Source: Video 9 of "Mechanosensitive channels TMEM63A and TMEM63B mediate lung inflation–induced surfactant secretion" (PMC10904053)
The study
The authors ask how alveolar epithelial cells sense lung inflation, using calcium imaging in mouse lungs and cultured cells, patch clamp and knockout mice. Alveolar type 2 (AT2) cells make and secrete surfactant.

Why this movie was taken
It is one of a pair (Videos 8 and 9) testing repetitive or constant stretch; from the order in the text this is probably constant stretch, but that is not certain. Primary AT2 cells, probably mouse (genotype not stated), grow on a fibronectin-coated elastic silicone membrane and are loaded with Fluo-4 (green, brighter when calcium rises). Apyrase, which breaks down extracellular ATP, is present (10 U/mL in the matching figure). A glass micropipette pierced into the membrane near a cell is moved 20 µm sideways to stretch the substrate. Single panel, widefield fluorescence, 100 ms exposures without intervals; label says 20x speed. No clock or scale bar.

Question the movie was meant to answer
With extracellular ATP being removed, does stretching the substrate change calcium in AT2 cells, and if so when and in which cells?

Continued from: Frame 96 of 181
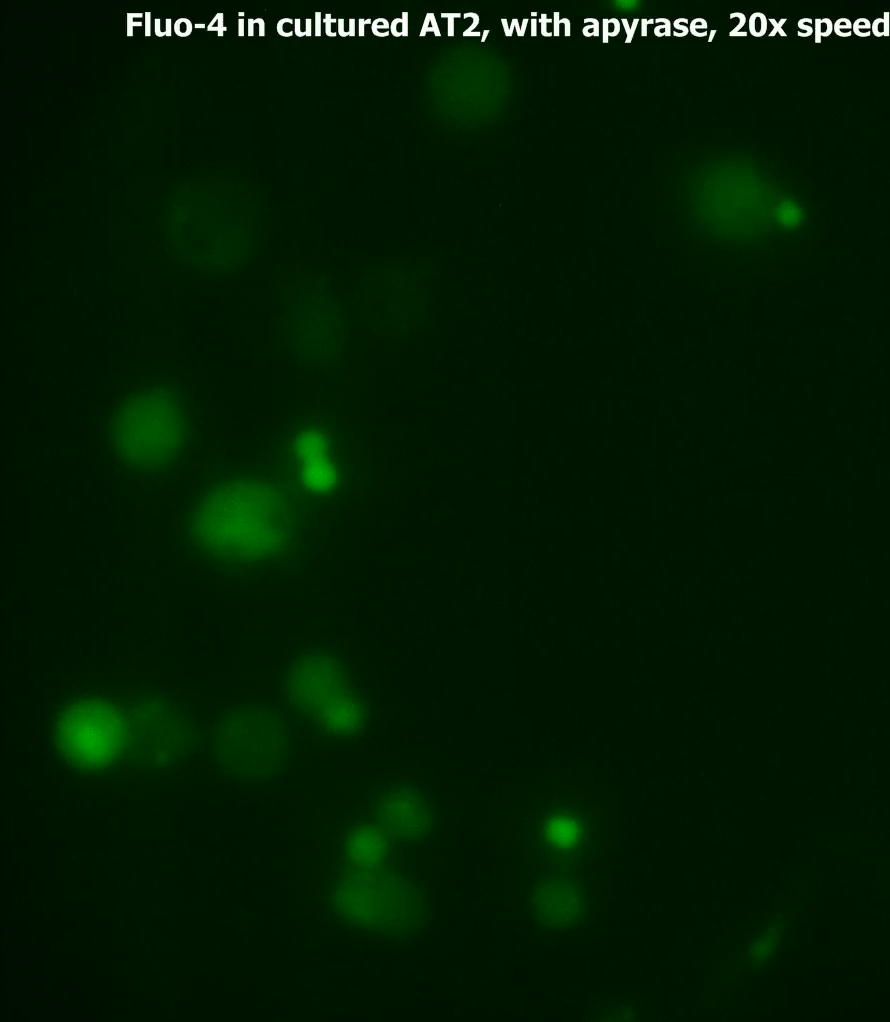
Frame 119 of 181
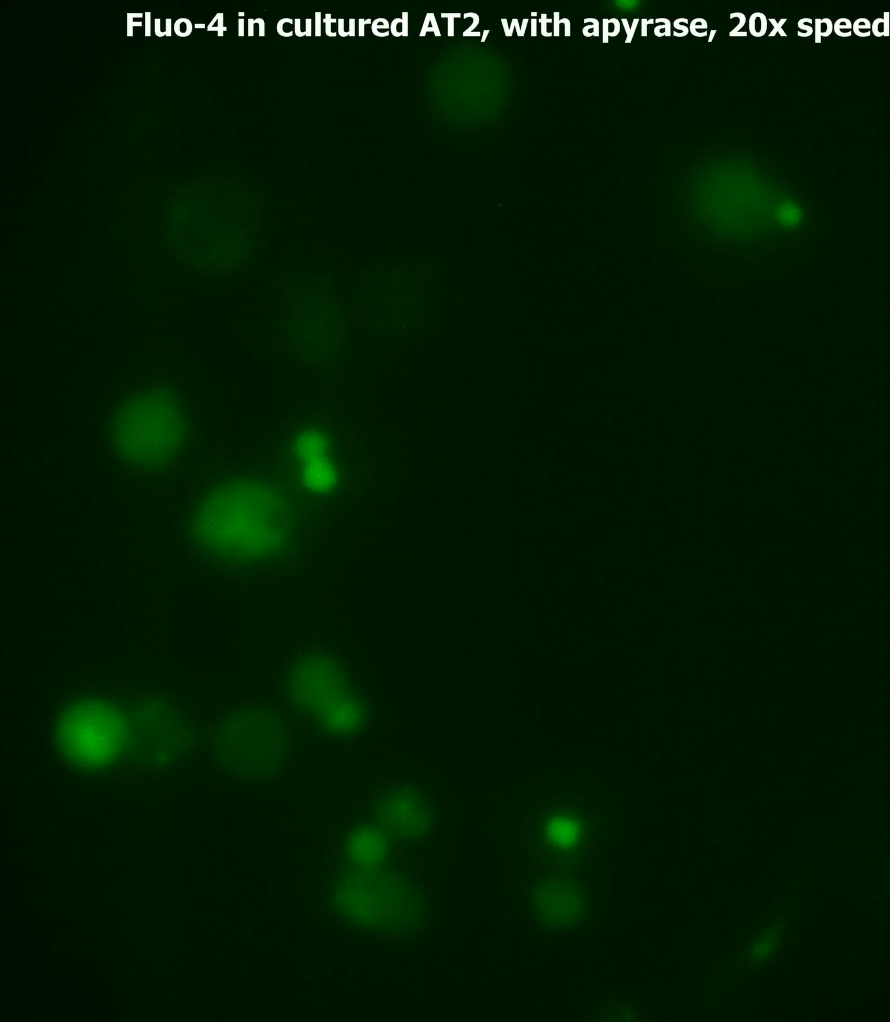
The AT2 cells did not visibly respond over this interval: none shows a transient, climb or spread of signal between touching cells, including those in the lower clusters. Many dim together by about 2-3%, which suggests slight bleaching or focus drift rather than calcium. The gap beyond the lower-right pair is unchanged, so the membrane is still held and has not detectably crept back.

A static hold gives rapidly inactivating channels no fresh stimulus, and in other adherent cells the cytoskeleton can relax some of a sustained load. Here the large cell keeps its slight elongation, so its body has not rounded up again under the load. Continued quiet is still less informative about direct sensing than the silence during the pull itself. It does argue against a slowly building calcium leak or delayed injury, since the cells keep both their dye and a low, stable signal.

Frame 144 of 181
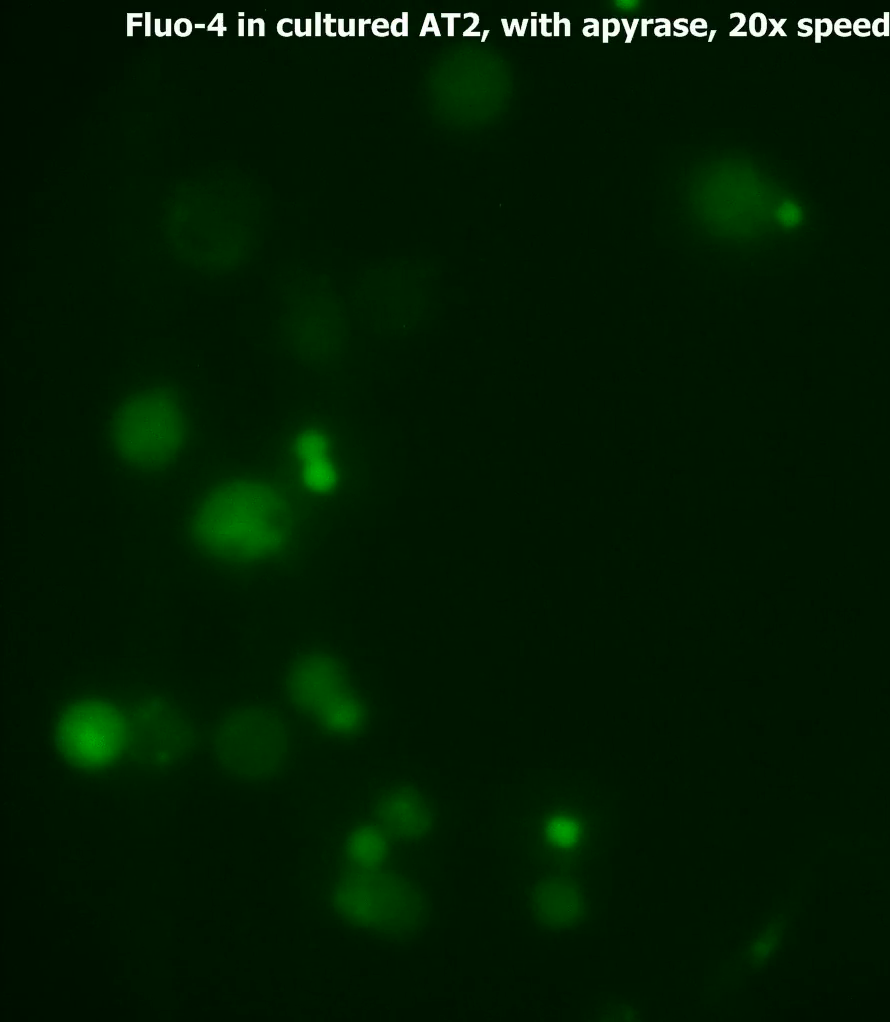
The AT2 cells did not visibly change: the membrane is still held, and calcium stays at rest in both touching and isolated cells. Cell positions, the gap beyond the lower-right pair and the narrow object near the presumed pipette site are all steady.

The quiet has now probably lasted more than a minute since the pull, so a stretch-driven response delayed by tens of seconds looks increasingly unlikely in these cells. The patchy, notched dye pattern in the large cell also persists. Those dim areas are probably organelles or vacuoles that exclude Fluo-4, possibly lamellar bodies, and their stability gives no sign of large-scale remodelling. Surfactant secretion itself is not reported here, so calcium silence cannot be read as proof that no vesicle fused. In rat AT2 cells, fusion of a lamellar body often opens a calcium entry that spreads through the cell (PMC2882333), but that entry runs through ATP-gated P2X4 receptors (PMC3792447), which apyrase might also quieten. The cells' ability to respond to ATP remains untested in this movie.

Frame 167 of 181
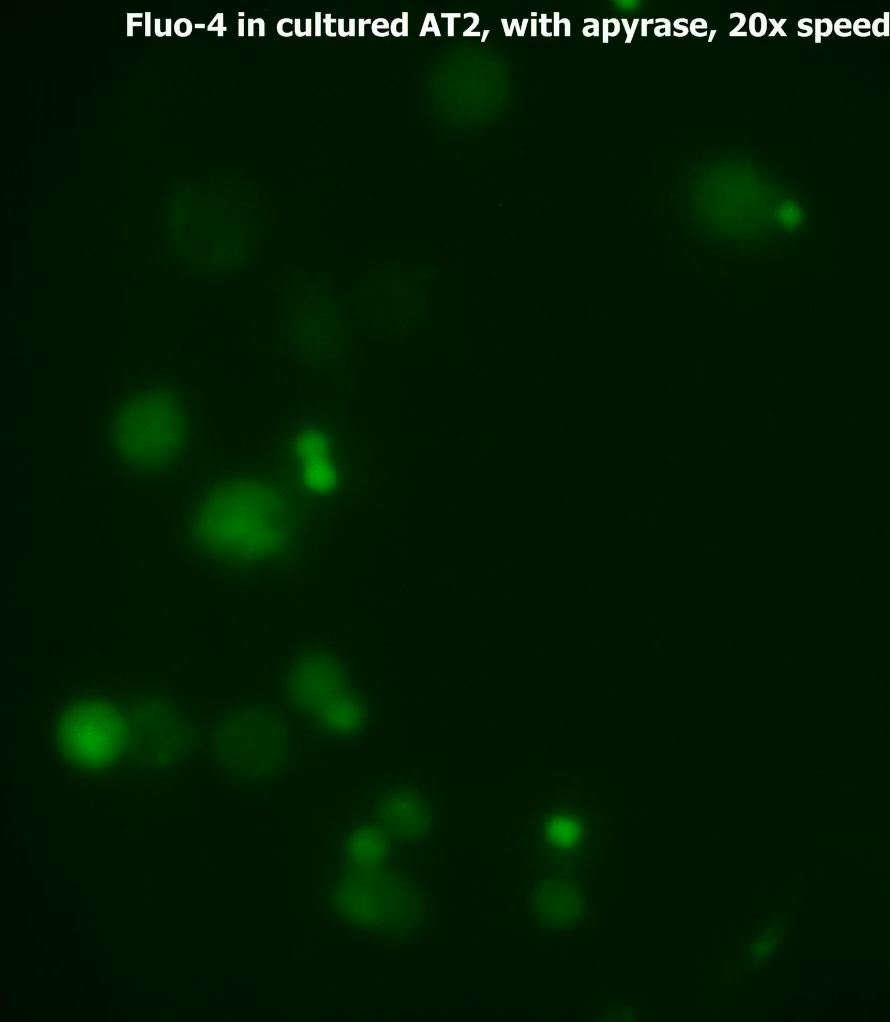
The AT2 cells did not visibly change: calcium stays at rest under the held load, with every cell within its own Fluo-4 flicker and no transient in touching or isolated cells. Cells and the narrow object near the presumed pipette site keep their places, so the membrane still has not been released.

Spontaneous transients are also absent, so the cells are quiet in general, not only in response to stretch. Apyrase could contribute by removing ATP that would otherwise accumulate around them, but poor responsiveness in culture would look the same. Apyrase also converts ATP to AMP, which cell-surface enzymes can turn into adenosine (PMC5979391). In other work adenosine stimulates surfactant secretion through cAMP, a pathway Fluo-4 does not report. Calcium silence therefore does not mean that all purinergic signalling is off.

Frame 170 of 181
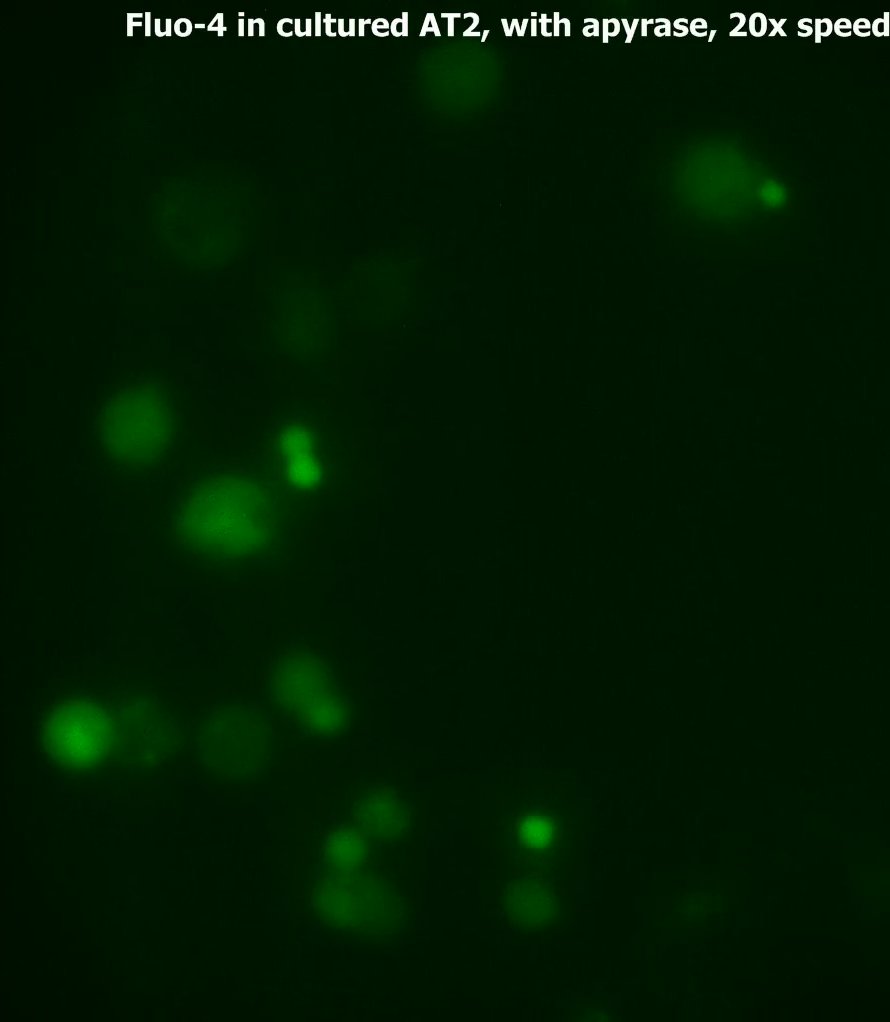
The stretch is now being released: the membrane recoils and carries the attached AT2 cells back, with no clear calcium rise. They first shift slightly, then move back together, reversing the pull. The narrow object near the presumed pipette site returns about three times as far as the lower-right pair, narrowing their gap by about a quarter, while upper and lower cells move apart as the cross-compression eases. One long hold followed by unloading strongly supports constant stretch.

That object loses its narrow form and becomes broad and dim as it moves back. Its brightness follows position, as a pipette tip or membrane fold leaving focus would, and gives no evidence of a calcium change.

Unloading is itself a mechanical stimulus, since membrane tension and cytoskeletal forces rebalance. The cells' Fluo-4 shows no rise, so channels are either not opening enough to detect or a response has not yet had time to develop.

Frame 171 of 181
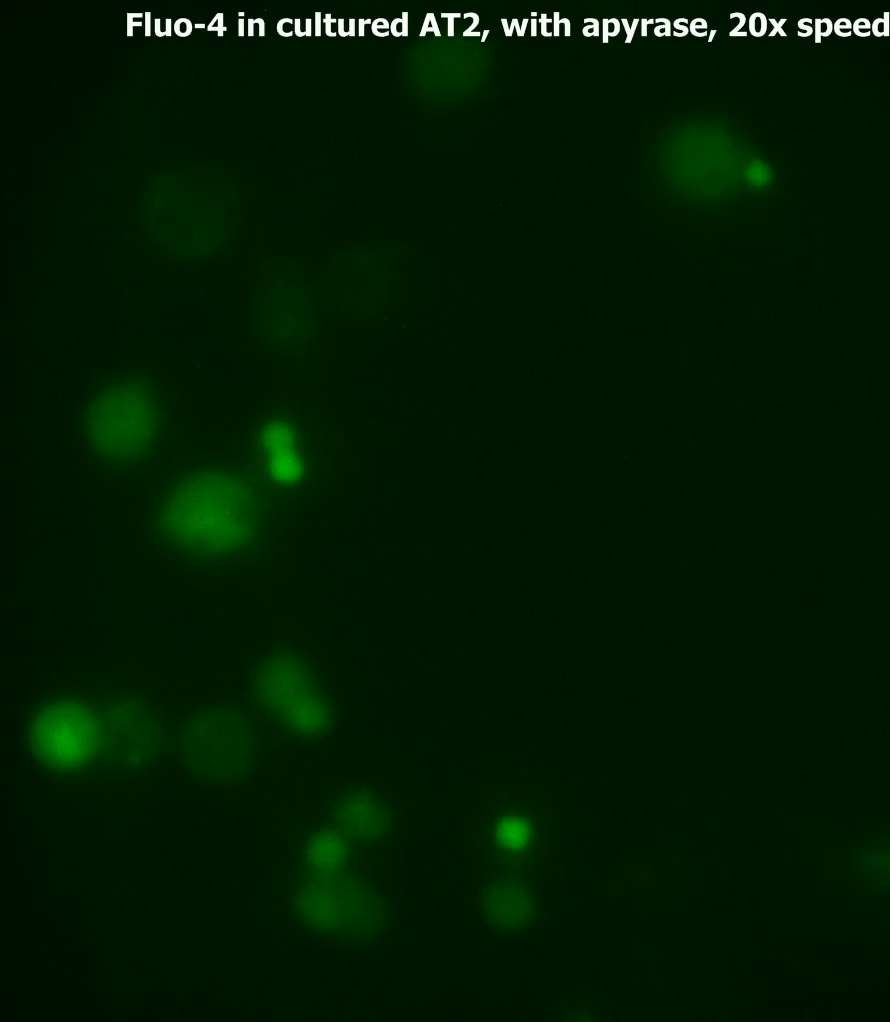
The membrane is still recoiling and carrying the AT2 cells back, and release has not visibly raised their calcium. The lower-right pair moves back almost twice as far as the far-left cell, trimming the spacing between them by about 2%. Upper cells retreat upward, most of all the one at the upper right, while the lower clusters shift slightly the other way. This mirrors loading, so the membrane is shedding both tension along the pull and compression across it, with little sign of cells detaching. The large cell is also losing part of its elongation, as expected if its shape follows the membrane.

The object nearest the presumed pipette site has become too faint and diffuse to judge. At the far right, the faint cell that was carried out of view during the pull comes back into the field, so its growing signal there reflects its return rather than calcium entry.

The well-resolved cells keep their Fluo-4 near baseline. Their silence during unloading matches that during the pull, though a response needing seconds to build would not show yet.

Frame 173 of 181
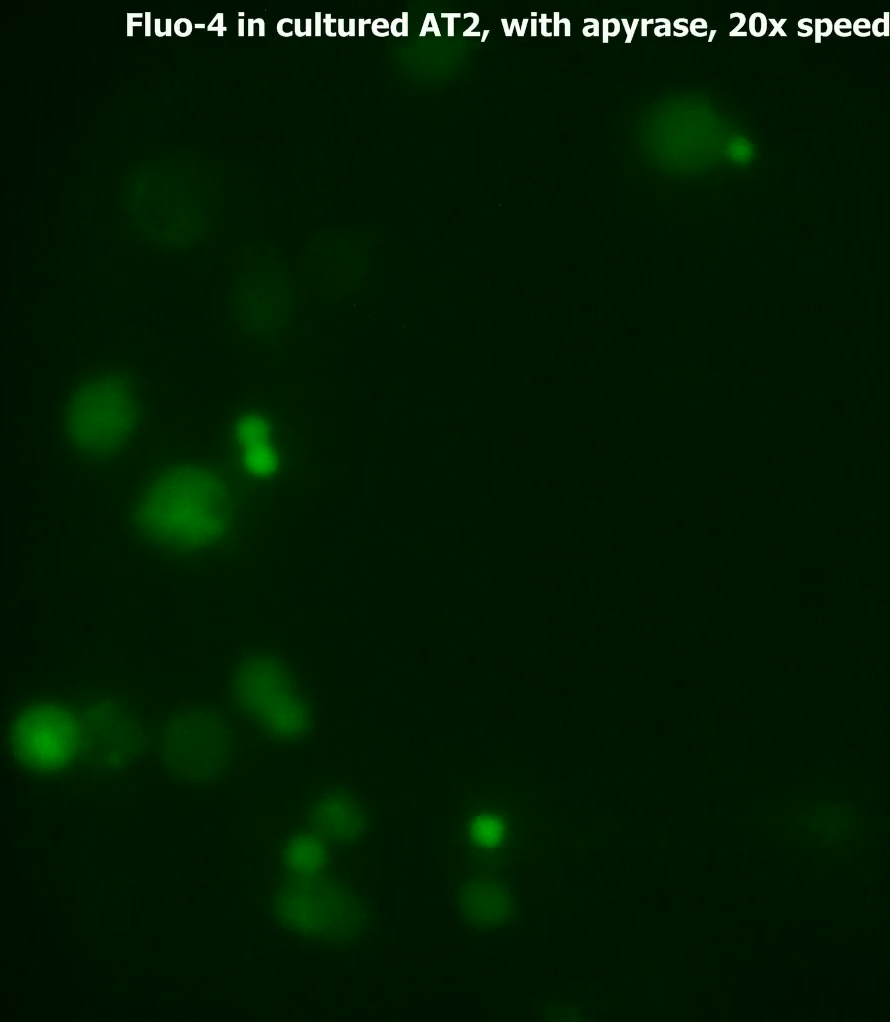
The membrane keeps recoiling, unloading the AT2 cells further, and their cytosolic calcium still shows no rise. The cells move back together. The lower-right pair returns about a third farther than the far-left cell, shortening their spacing by only 1-2%. Upper cells retreat upward, most strongly at the upper right, while the lower clusters edge slightly the other way, so cross-compression is still easing. Because the cells follow the membrane and keep their outlines, their adhesions have probably survived the cycle.

The faint cell at the right moves back farthest and looks broad and dim as it comes fully into view, which fits a cell lying out of focus rather than one filling with calcium. Fluo-4 in the better-resolved cells stays near baseline.

Release began probably a few seconds ago, so fast channel-driven entry large enough to fill a cell now looks unlikely. Slower store release remains possible, although apyrase should limit any ATP signal that would trigger it.

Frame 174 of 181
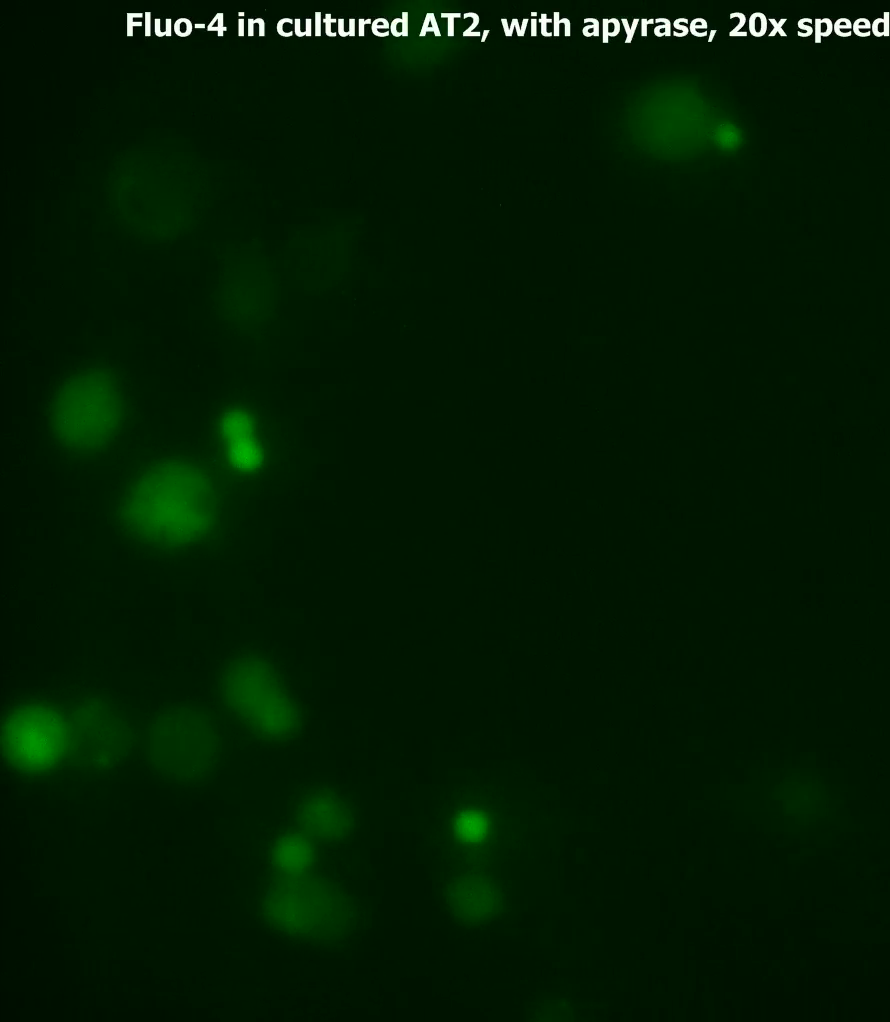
The membrane is still unloading the AT2 cells, and their cytosolic calcium stays at rest. All move back together but unequally: the faint cell near the right edge returns about twice as far as the lower-right pair, and the pair somewhat farther than the far-left cell. Spacing therefore shrinks by roughly 4% on the right but only about 1% on the left, so most of the strain being shed is again near the presumed pull site. Upper cells also retreat upward while the lower-left cells barely do, as cross-compression eases the rest of the way.

Cells keep their outlines and contacts, and none shows a transient. Since the release began, the far-left cell has dimmed by about 6% while the upper-right cell has brightened by about 8%. These shifts go in opposite directions and reverse those of the pull, so they follow position and focus rather than calcium.

Unloading should mostly lower membrane tension, favouring closure of stretch-gated channels. The silence therefore mainly argues against a release-triggered ATP or injury response, and says less about direct sensing of stretch.

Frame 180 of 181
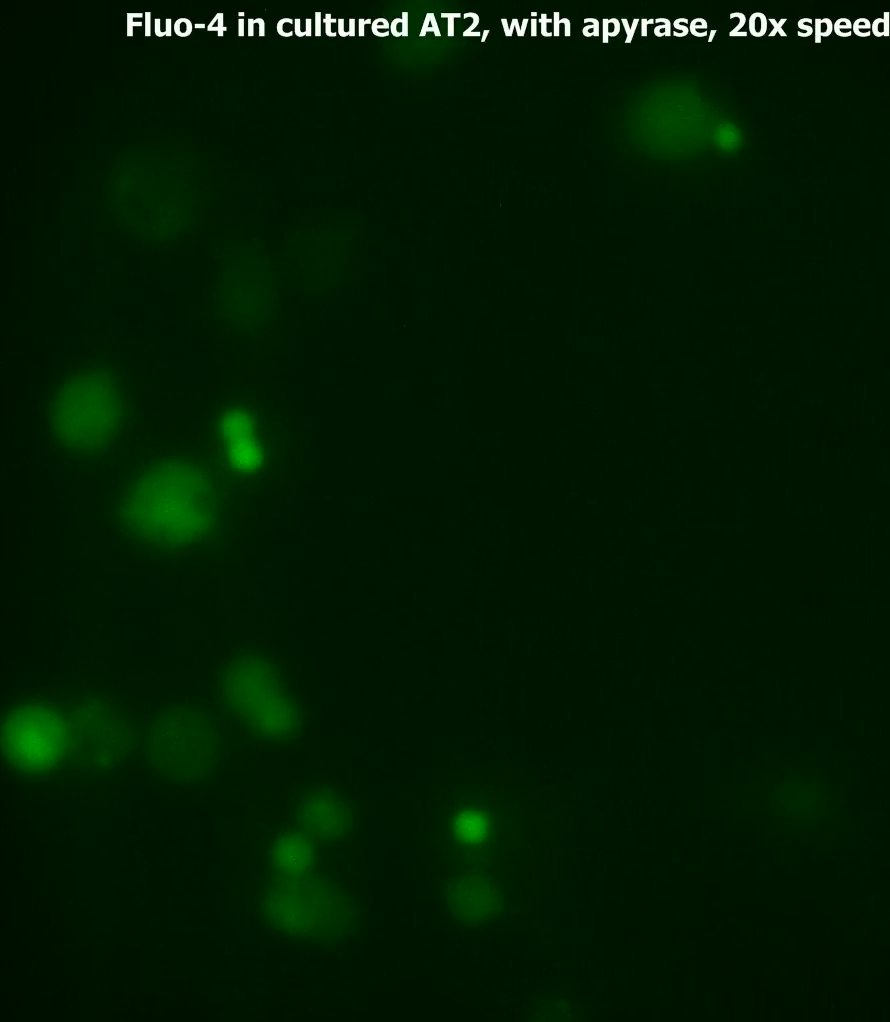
The AT2 cells have settled after the release and did not visibly change: recoil has stopped, and cytosolic calcium stays at rest. Cells hold their positions and contacts, and Fluo-4 stays within flicker in single and touching cells alike. The large cell keeps its notched dye pattern and has lost the slight elongation it carried under load. Spacings are back within about half a percent of their resting values, which suggests a mostly elastic membrane with the cells still anchored to it. These probably several quiet seconds weaken the case for a release-triggered response, though the movie ends too soon to exclude a slower one.

Overall, with apyrase present, no clear calcium rise appeared in any well-resolved cell during pull, hold or release. This is compatible with AT2 cells depending on extracellular ATP for stretch-evoked calcium signals, and gives no support for a strong direct response. It cannot prove either: the membrane under these cells was compressed across the pull more than it was lengthened along it, and this movie contains neither an untreated comparison nor a test of responsiveness.

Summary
AT2 cells secrete surfactant, and in other work calcium promotes that secretion. Stretch could raise calcium directly, through channels, or indirectly, through released ATP, which apyrase removes here. The cells were quiet at rest (frames 1-17), were pulled with the membrane (about 18-24), held under load (to about 167), then unloaded (about 168-174) and settled (180). No calcium transient appeared in any cell that could be followed. There is no clock; if the file plays at 30 frames per second, as a companion movie's label suggests, the pull and release each took about 4 s and the hold about 95 s.

The load was real but mixed. The membrane under the cells lengthened by about 4% along the pull (up to 8% toward the lower-right pair) and shortened by about 9% across it, then recovered almost fully. The narrow object nearest the pull is not the faint cell seen there at rest, which left the field and came back. It is probably the pipette tip or membrane deformed around it, and its brightness says nothing about calcium.

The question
With apyrase present, constant stretch produced no detectable calcium response, whether during the pull, the hold or after release. During the hold, no followed cell rose more than about 4% above its own local level, and the well-resolved ones not more than about 2%. Slow brightness shifts of up to about 10% did occur; those at the pull and release had opposite signs in different cells and reversed on release, so they fit position and focus. One pull, one hold and one release establish constant stretch.

The companion movies help. In Video 8, what appears to be the same field was stretched repeatedly with apyrase, and again no transients appeared. In Video 10, without apyrase, three of seven measured cells fired repeated transients of about 20-60% after repetitive stretching, so the method can detect them. Together this supports extracellular ATP as the main route to whole-cell calcium signals. It is not a matched test: Video 10 shows other cells and a repetitive stimulus, four of its seven cells stayed silent, and nothing shows that the cells here could respond. Small local calcium entry would also be missed.

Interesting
1. The membrane was compressed across the pull about twice as strongly as it was stretched along it, so its area under the cells fell by about 5%. If channels respond to membrane tension, this may be a weak stimulus, unlike the expansion of an inflating alveolus. I am confident of the displacements; the effect on cell tension is a guess. Test with substrate beads, a membrane-tension probe and equibiaxial stretch.

2. Some rounded cells deformed with the membrane. The large, notched cell and the rounded cell above it became about 5-6% more elongated along the pull, stayed so through the hold and recovered on release; both did the same with repeated pulls in Video 8, whereas one dim round cell did not change. Adhesions therefore pass load to some cell bodies, so calcium silence there is not simply failed force transfer. Fairly confident of the shape change; a focus contribution is possible. Test with z-stacks and a membrane dye.

3. Small, bright bodies stayed with their larger neighbours throughout the stretch cycle, so they are probably attached to them or to the membrane. They could be dying cells, fragments or contaminating leukocytes. Attachment is fairly likely; identity is uncertain. Test with annexin V, propidium iodide, surfactant protein C and CD45.

